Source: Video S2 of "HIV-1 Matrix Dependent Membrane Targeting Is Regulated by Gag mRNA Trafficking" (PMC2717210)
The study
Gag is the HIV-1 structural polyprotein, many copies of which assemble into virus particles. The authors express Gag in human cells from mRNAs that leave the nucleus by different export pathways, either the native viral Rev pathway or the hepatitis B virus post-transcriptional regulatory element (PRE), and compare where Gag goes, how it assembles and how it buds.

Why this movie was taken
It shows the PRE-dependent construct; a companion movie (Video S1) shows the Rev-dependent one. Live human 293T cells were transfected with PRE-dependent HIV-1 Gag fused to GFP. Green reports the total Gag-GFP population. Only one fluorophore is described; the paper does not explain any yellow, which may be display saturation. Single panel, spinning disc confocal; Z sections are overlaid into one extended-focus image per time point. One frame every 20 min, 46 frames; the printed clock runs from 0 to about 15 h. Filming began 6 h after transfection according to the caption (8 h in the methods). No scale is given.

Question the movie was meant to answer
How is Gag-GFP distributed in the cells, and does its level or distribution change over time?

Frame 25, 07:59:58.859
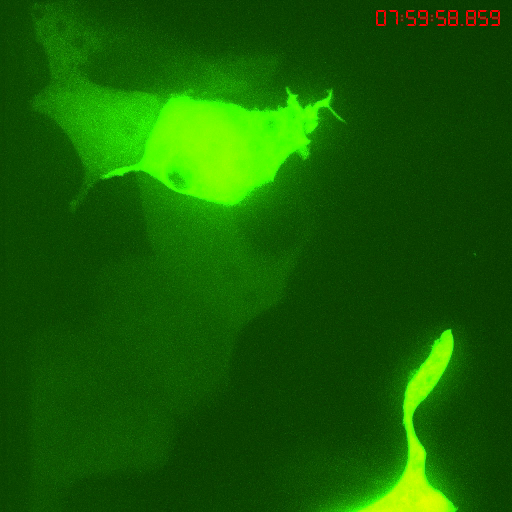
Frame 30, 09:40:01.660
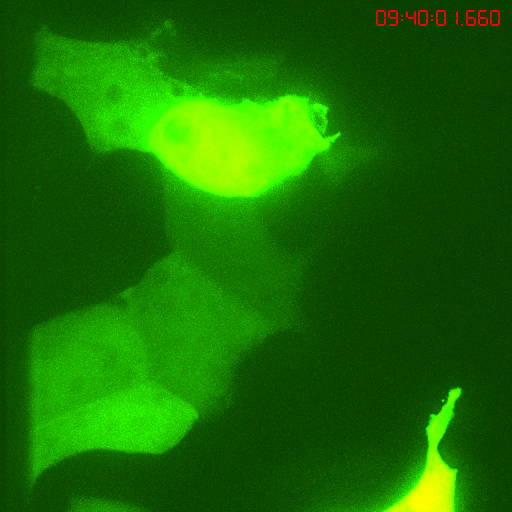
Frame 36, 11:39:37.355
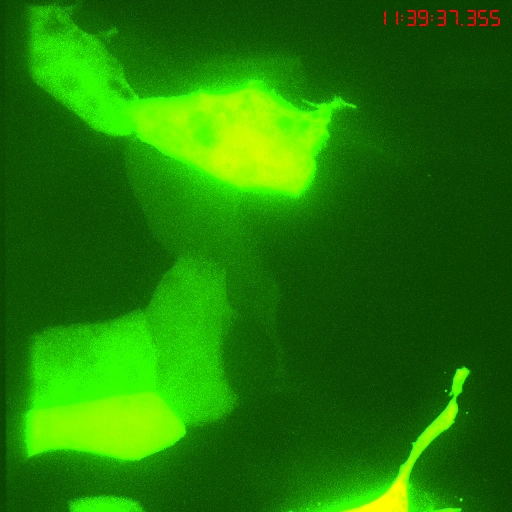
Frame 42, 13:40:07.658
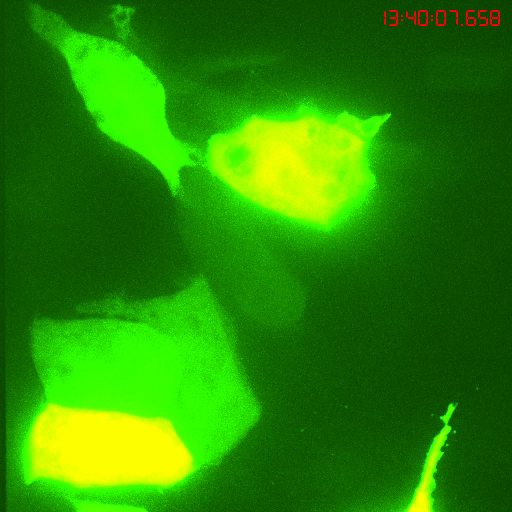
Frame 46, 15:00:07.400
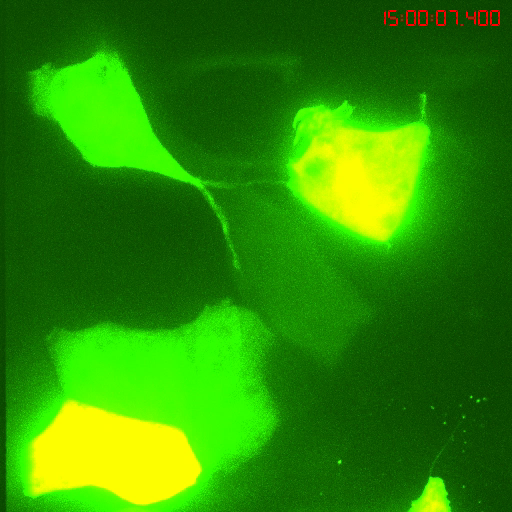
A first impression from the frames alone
Gag-positive specks outside the cells appear late, mainly beside the cell that has been strongly positive longest. Frames show a few specks by the arm tip from about 09:20, about ten by 12:40 and about twenty at 15:00. Several lie well away from the arm and few hold their place between frames. Few or none are seen beside the late cluster's lowest cell, although it reaches the top of the display range. The specks therefore may follow time spent at high Gag, or the arm itself, rather than Gag level alone. Inference: slow or inefficient particle release after a long lag, or Gag-loaded vesicles or membrane debris. If they are particles, the PRE route would delay or reduce assembly rather than abolish it. Haze around the other bright cells could hide specks there.

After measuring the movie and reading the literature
Late Gag specks beside one overloaded cell
Late in one movie, small fluorescent specks gather outside the one cell that has been very bright longest; they fit the rare late Gag spots and faint release the paper already shows, but pieces torn from that cell's shrinking arm cannot be excluded.

The decisive tests cannot be run: there is no GFP-only or assembly-defective movie, no second PRE movie and no electron microscopy. What follows concerns one cell in one movie.

When Gag is made from a PRE-exported mRNA, it fills the cell and rarely forms the surface spots typical of assembly. The question is whether specks seen late, outside one bright cell, mean that release is only delayed.

The specks are real. A fixed filter finds 0-3 in the lower-right area through frame 38, then 4-16 in frames 39-46. Over the field, 70 of 92 round detections in those frames are nearest the lower-right cell, against 21.8 expected from area. Detections are not independent, and frame 42 breaks the pattern (3 of 8). Onset is earlier than claimed: two bright specks appear in frame 23, about 07:20. Dark hits in frames 43-46 looked worrying, but none is round and 23 of 25 adjoin bright hits, as planted spots also produce. Haze is not hiding comparable specks near the other cells, except in one small strip in frame 46.

Their nature is undecided. Specks are as compact and as unstable in position as those in Video S1, which suits particles or small vesicles alike. The arm thins to a beaded fibre, and by eye a row of specks marks its former course in frame 46, so some are plausibly fragments. Others are far from the cell; no shared drift was found, and origin cannot be traced.

The claim about time or the arm is untested. The top cell is followed only about 8 hours after reaching an arbitrary display level, the lowest-left about 4, against about 10 before the lower-right rise. Early specks about 4 hours after the lower-right cell crossed that level weaken a simple duration rule. Saturation hides true levels.

The paper already holds the main implication. It reports slower assembly, and very late puncta in 7 of 30 PRE cells at mean intensity 1079. Faint pellet bands for PRE Gag appear in Fig. 4B and Fig. 5B, while Fig. 2C shows essentially none, so the evidence for residual release is mixed. Fig. 1B stops before the rise. Later work with 4xCTE in HeLa found similar puncta timing to the Rev pathway.

Best reading: rare late assembly or release from one overloaded cell, mixed with arm debris, about even odds that any speck is an assembled particle. New here is only the place of the specks, and interest is low.

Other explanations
1. Gag-loaded fragments or migrasome-like vesicles from the thinning arm, without a Gag lattice (about 38% as the sole source). For: the arm thins to a beaded fibre in frames 43-46, and in frame 46 a row of specks lies along its former course, by eye only. Against: median distance from the cell is 48-66 px in frames 43-46 and 92 px in frame 42, and some lie where no bright cell was seen, though specks drift.
2. Floating particles or debris from cells outside the frame (about 10%). For: few hold place, the cell body leaves the view, another cell lies at the bottom edge, and frame 42 shows no lower-right excess over the lower left. Against: 70 of 92 detections nearest this cell against 21.8 by area. A common flow was not found.
3. Noise, haze or display scaling (under 2%). Against: contrast, round-spot test, dark-spot and planting controls.
4. Time at high Gag or the arm, rather than level: cannot be separated with one cell. An arbitrary display level was crossed by about frame 10 (lower-right), 19-22 (top) and 34 (lowest-left), sampled every third frame. The top cell is followed only about 8 h after crossing, less than the roughly 10 h before the lower-right rise. Yet the lower-right cell had two bright specks nearby about 4 h after crossing (frame 23), when the top cell at a similar delay had at most one hit; this weakens a simple duration rule but rests on single events.

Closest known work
Nearest, PMC2717210 (source, opened): same construct and cells; late puncta in 7 of 30 PRE cells and faint residual pellet bands. Left as new: only that, in Video S2, specks lie outside the cells and cluster near one of them with a retracting arm.
PMC4829213 (opened by passages): live Gag-CFP from RRE or 4xCTE RNAs in HeLa; similar puncta timing (20.3 and 16.7 h); different element and viral leader, no late-only defect.
PMC7667035 (opened by passages): CTE and RRE RNA motion, with Gag puncta at the membrane; not late release.
PMC12510583 (opened by passages): review of virus-induced migrasomes at retraction fibres; passages read do not treat Gag.
PMC9023195 (search abstract only): migrasomes on retraction fibres.
No search result described specks around PRE Gag cells.

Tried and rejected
A 6-sigma filter with another cell mask gave many cell-edge and early-frame hits; 8 sigma was used. The first planting run gave no output, replaced by a check. Common drift of specks: at chance in 6 of 6 frame pairs, so origin could not be traced. Overlap with the cell's old footprint: uninformative, since specks do not stay put. Mobility and compactness: resemble S1 specks, but do not identify particles. Contrast was not compared between movies, because display scaling is unknown.

